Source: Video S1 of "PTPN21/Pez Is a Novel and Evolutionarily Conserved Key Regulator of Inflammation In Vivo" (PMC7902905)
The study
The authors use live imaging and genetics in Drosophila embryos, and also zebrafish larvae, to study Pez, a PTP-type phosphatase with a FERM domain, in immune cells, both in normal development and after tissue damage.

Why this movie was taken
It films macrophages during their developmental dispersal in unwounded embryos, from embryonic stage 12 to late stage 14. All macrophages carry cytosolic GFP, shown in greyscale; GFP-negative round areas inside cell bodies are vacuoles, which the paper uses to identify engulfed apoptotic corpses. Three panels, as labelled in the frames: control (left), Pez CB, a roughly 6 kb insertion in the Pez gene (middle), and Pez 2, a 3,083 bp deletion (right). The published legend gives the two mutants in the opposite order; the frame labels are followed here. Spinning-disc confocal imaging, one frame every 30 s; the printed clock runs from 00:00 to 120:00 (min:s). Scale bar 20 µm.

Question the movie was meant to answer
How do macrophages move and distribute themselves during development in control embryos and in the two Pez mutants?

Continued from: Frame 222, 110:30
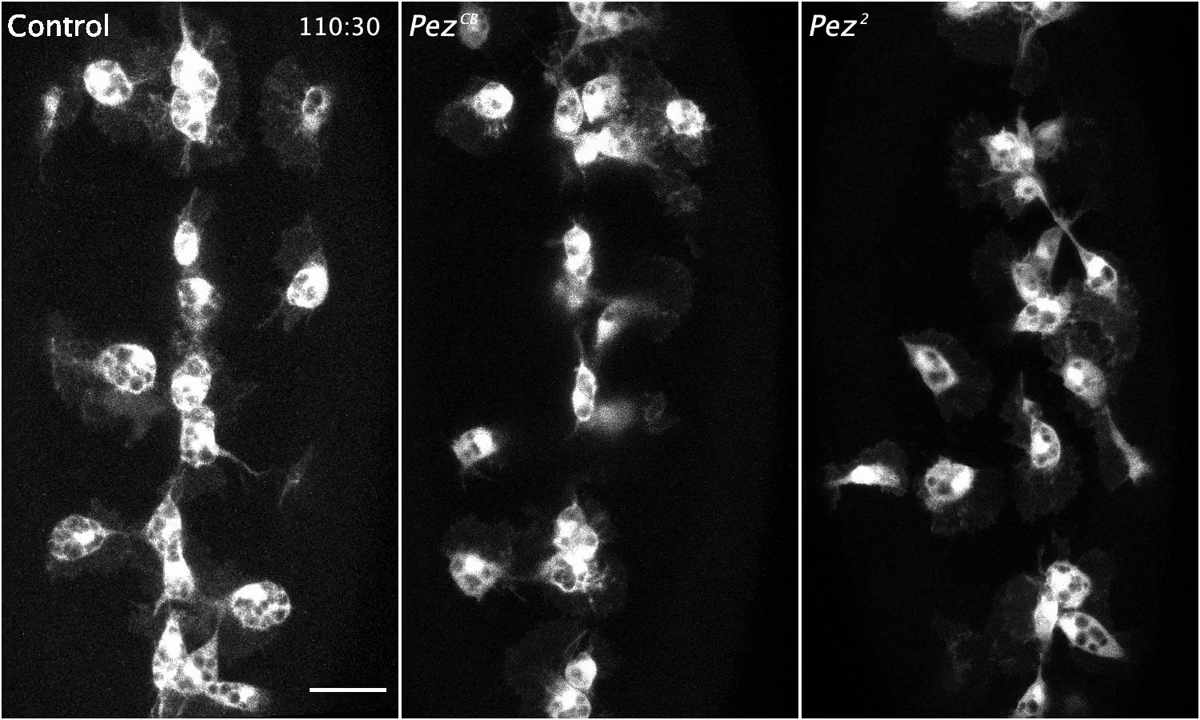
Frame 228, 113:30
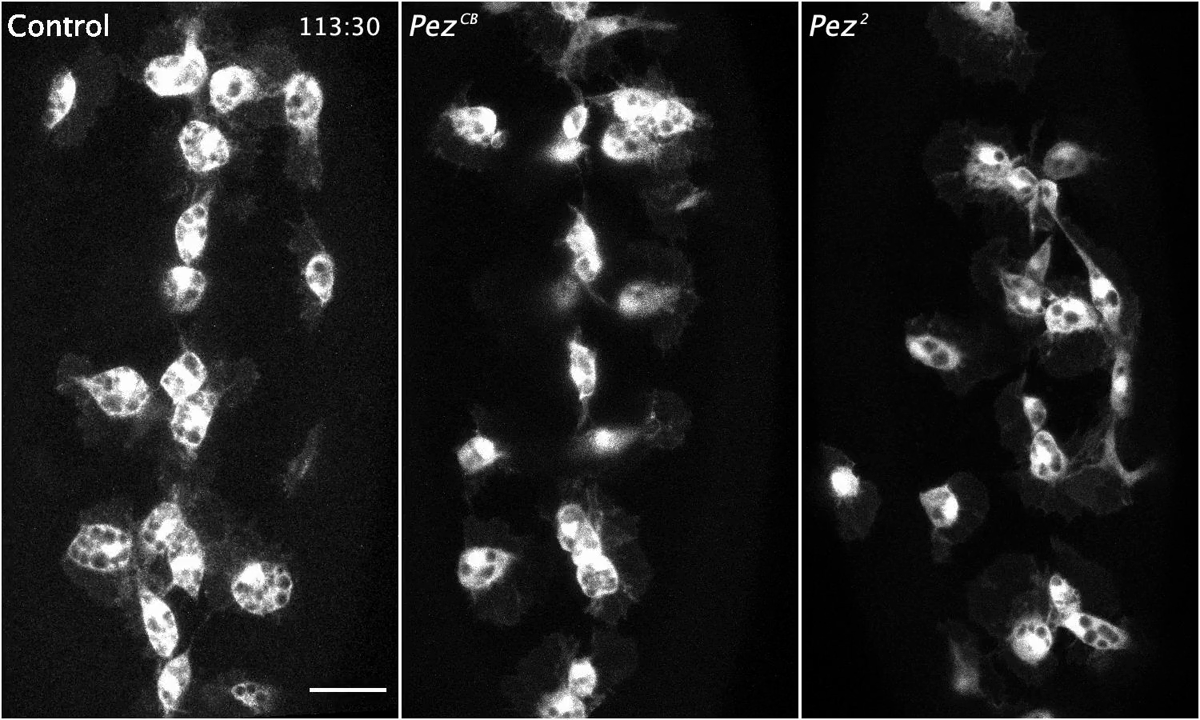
Control macrophages are exchanging places within the headmost row, where one cell's arrival is followed by others leaving. The left flank cell moves about 17 µm inward, reaching the midline cluster by 112:00. Over the next minute one cluster cell separates about 9 µm to the right and another about 8 µm away from the head. Contact repulsion or crowding could cause this, although the rightward cell then links to the flank cell beyond it. That flank cell, earlier only a thin remnant, regains a full vacuolated body, which favours movement in depth or spreading over permanent departure. The heavily vacuolated left cell stays out, despite briefly touching its cluster.

In Pez CB, midline cells move 8–10 µm outward and gather against the right flank cell, so they spread as a group rather than spacing out; farther along, a blurred cell also moves about 10 µm outward.

In Pez 2, a flank cell narrows and shifts about 9 µm outward, linking with its neighbour in a thin chain along the flank. Both mutants still leave the midline while keeping contacts.

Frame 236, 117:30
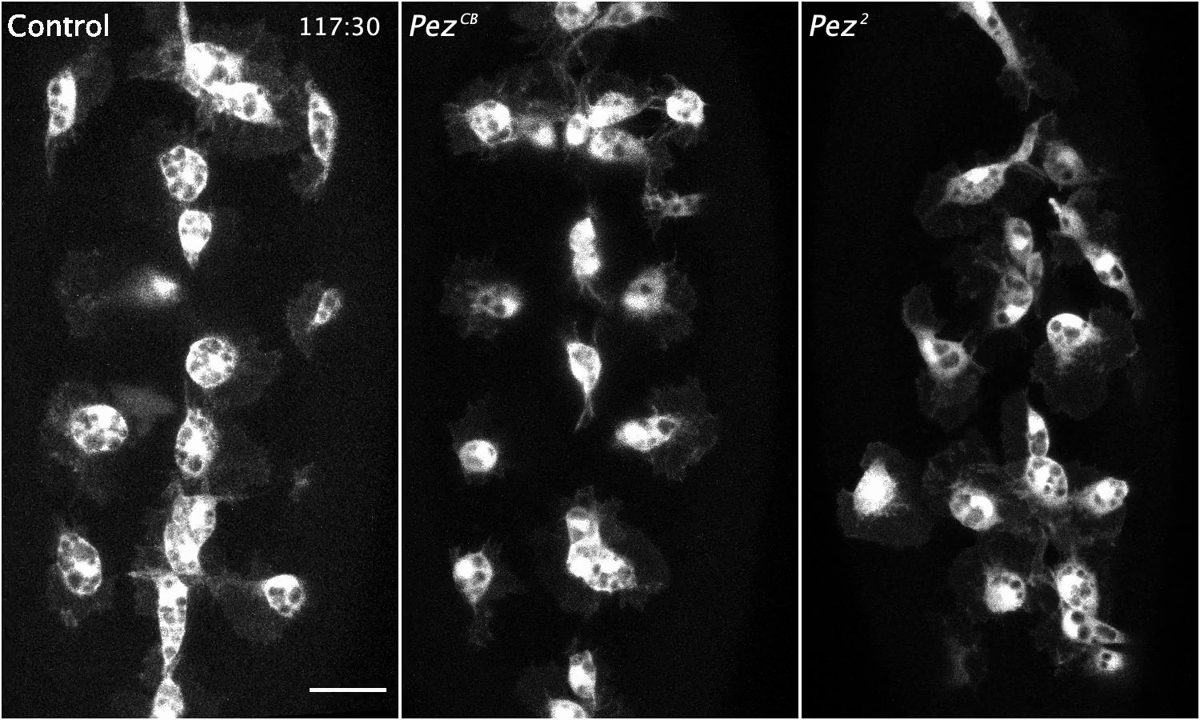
Control macrophages now space out after a collision, a good candidate for contact repulsion. A left flank cell touches the joined midline pair around 115:00–116:00, then retreats about 9 µm. The pair also parts, its centre spacing doubling to about 22 µm, although midline neighbours or channel cues could contribute. Nearer the head, another control cell leaves the column behind a broad outward lamellipodium and blurs, probably entering a lateral channel. Farther along, both flank cells edge outward while a midline cell reaches processes sideways.

In Pez CB, the crowded right-hand group opens as its outer cell separates. Blurred cells at the next two levels move about 13 µm and 10 µm outward and sharpen, giving flank cells on both sides at successive levels.

In Pez 2, the flank chain breaks: one cell body travels about 25 µm along its extended process, mostly by 115:30, and its trailing link then disappears. Detachment and segmental spacing thus remain possible in the mutants, though subtler defects cannot be excluded.

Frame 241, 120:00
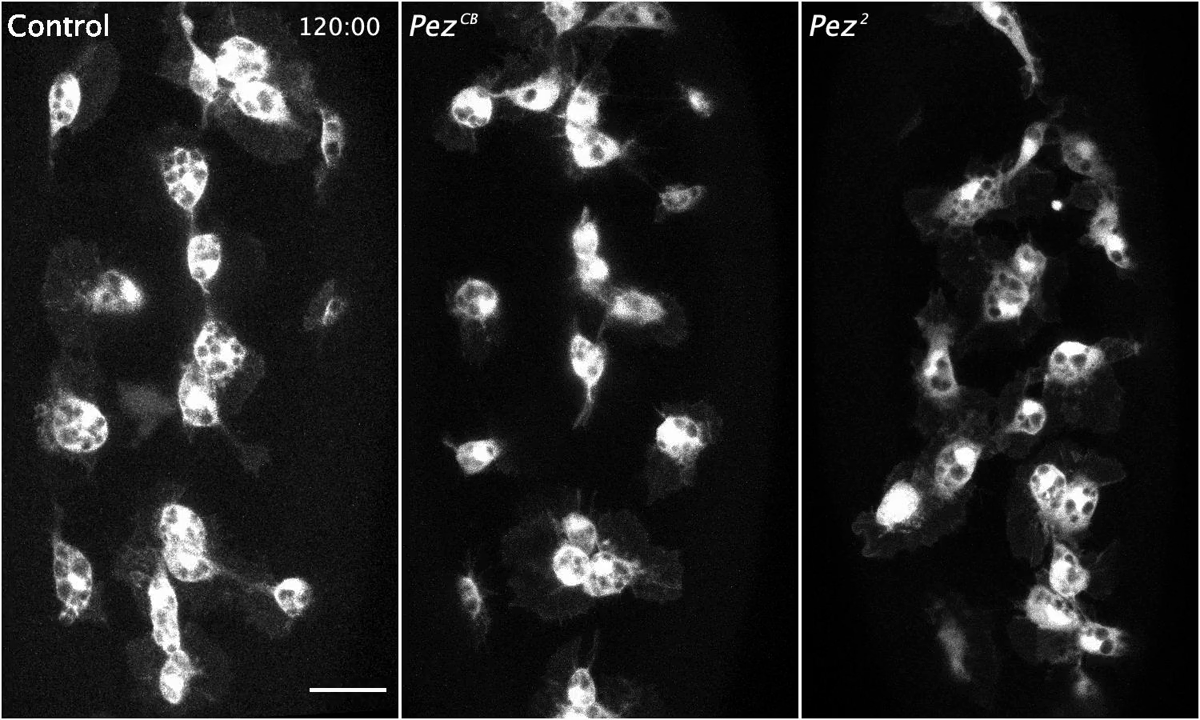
The macrophages end the movie in a column-and-flanks layout that is still changing, so spacing is maintained by continual movement rather than fixed positions. In control, the midline pair I offered as a candidate for repulsion closes again, its rear cell moving about 11 µm headward; that separation was short-lived. The pair nearer the head spaces out to about 21 µm, still joined by a thin link, and the blurred left cell moves about 10 µm outward and sharpens, so it did not leave the imaged depth.

In Pez CB, a right flank cell moves about 8 µm outward while another reconnects with the midline. In Pez 2, a midline pair parts by 118:30, and the one left behind pairs with a flank neighbour. Another cell retracts a process, apparently leaving a small GFP-filled fragment behind.

Across two hours, both mutants migrate, take lateral routes and redistribute much as control does. Pez therefore seems dispensable for gross dispersal, though one embryo each cannot exclude subtle differences in speed or spacing.

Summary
Embryonic macrophages disperse from the head along the ventral midline, probably guided by Pvf signals and confined beside the nerve cord, then spread sideways as lateral routes open. At 00:00 the cells form midline files and clusters, with the territory ahead nearly empty. By 60:30 the column has lengthened in all three embryos, its leaders crawling on broad lamellipodia and followers catching up in relays of about 20 µm. Cells begin to step sideways from about 10:00 in Pez 2, 20:00 in Pez CB and 26:00 in control, but many return. Some hold flank positions from about 46:00, often at matching body levels on both sides, which fits segmental channels.

From 82:30 clusters loosen as contacts break, yet neighbours also reunite. By 101:00–120:00 control cells occupy a midline column and two flank lines. In other work, lateral movement follows loss of Pvf at the midline, and simulated contact inhibition reproduces it (PMC4194352); the movie reports neither cause. GFP-free vacuoles become conspicuous as cells keep migrating, so corpse uptake and dispersal run in parallel.

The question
Control macrophages advance along the midline, leave it reversibly and end as a column with flank cells. Both mutants do the same in outline: from 00:00 to 60:30 the Pez 2 front gains about 65–70 µm and the Pez CB front about 40 µm, 82:30 and 101:00 show lateral exits, and 120:00 shows cells on both sides. The control front includes a cell that appeared ahead, so it gives no fair speed comparison. Pez CB ends with flank cells at several levels; Pez 2 spreads widely but less regularly, which tilt, stage or embryo variation could explain.

The movie answers partly. It shows that neither Pez lesion blocks dispersal, but one embryo per genotype, starting layouts that differ and cells changing depth prevent firm comparison of speed or spacing, and residual Pez function is not shown.

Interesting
1. Lateral exits are often reversed: the Pez 2 flank cell returns by 82:30 after about 25 minutes, and control cells do likewise. Midline attraction may compete with channel cues; in other work, keeping Pvf high at the midline delays lateral movement (PMC4194352). The reversals are clear, the cause uncertain. Track cells in 3D with Pvf or Pvr reduced, marking the channels.

2. Neighbours separate but also reconnect: the control pair that parts at 80:30 is back in one row by 90:00, and the midline pair at 115:00–120:00 closes again. Repulsion may be context-dependent or overridden by attraction. Confidence is moderate that contacts reform, low about why. Image actin and microtubules through many collisions and compare with randomised tracks.

3. Vacuoles take up more of the bright cell area as the movie runs, from about 2% to 11% in control, 4% to 7% in Pez CB and 2% to 8% in Pez 2, yet cells still move. Uptake may outpace digestion. The rise is fairly clear, although brightening GFP makes holes easier to detect. The genotype difference is very uncertain, and the study's own stage 15 vacuole counts are described as showing no significant phagocytic defect. Count vacuoles blind in 3D across many embryos, with apoptotic and acidification reporters.

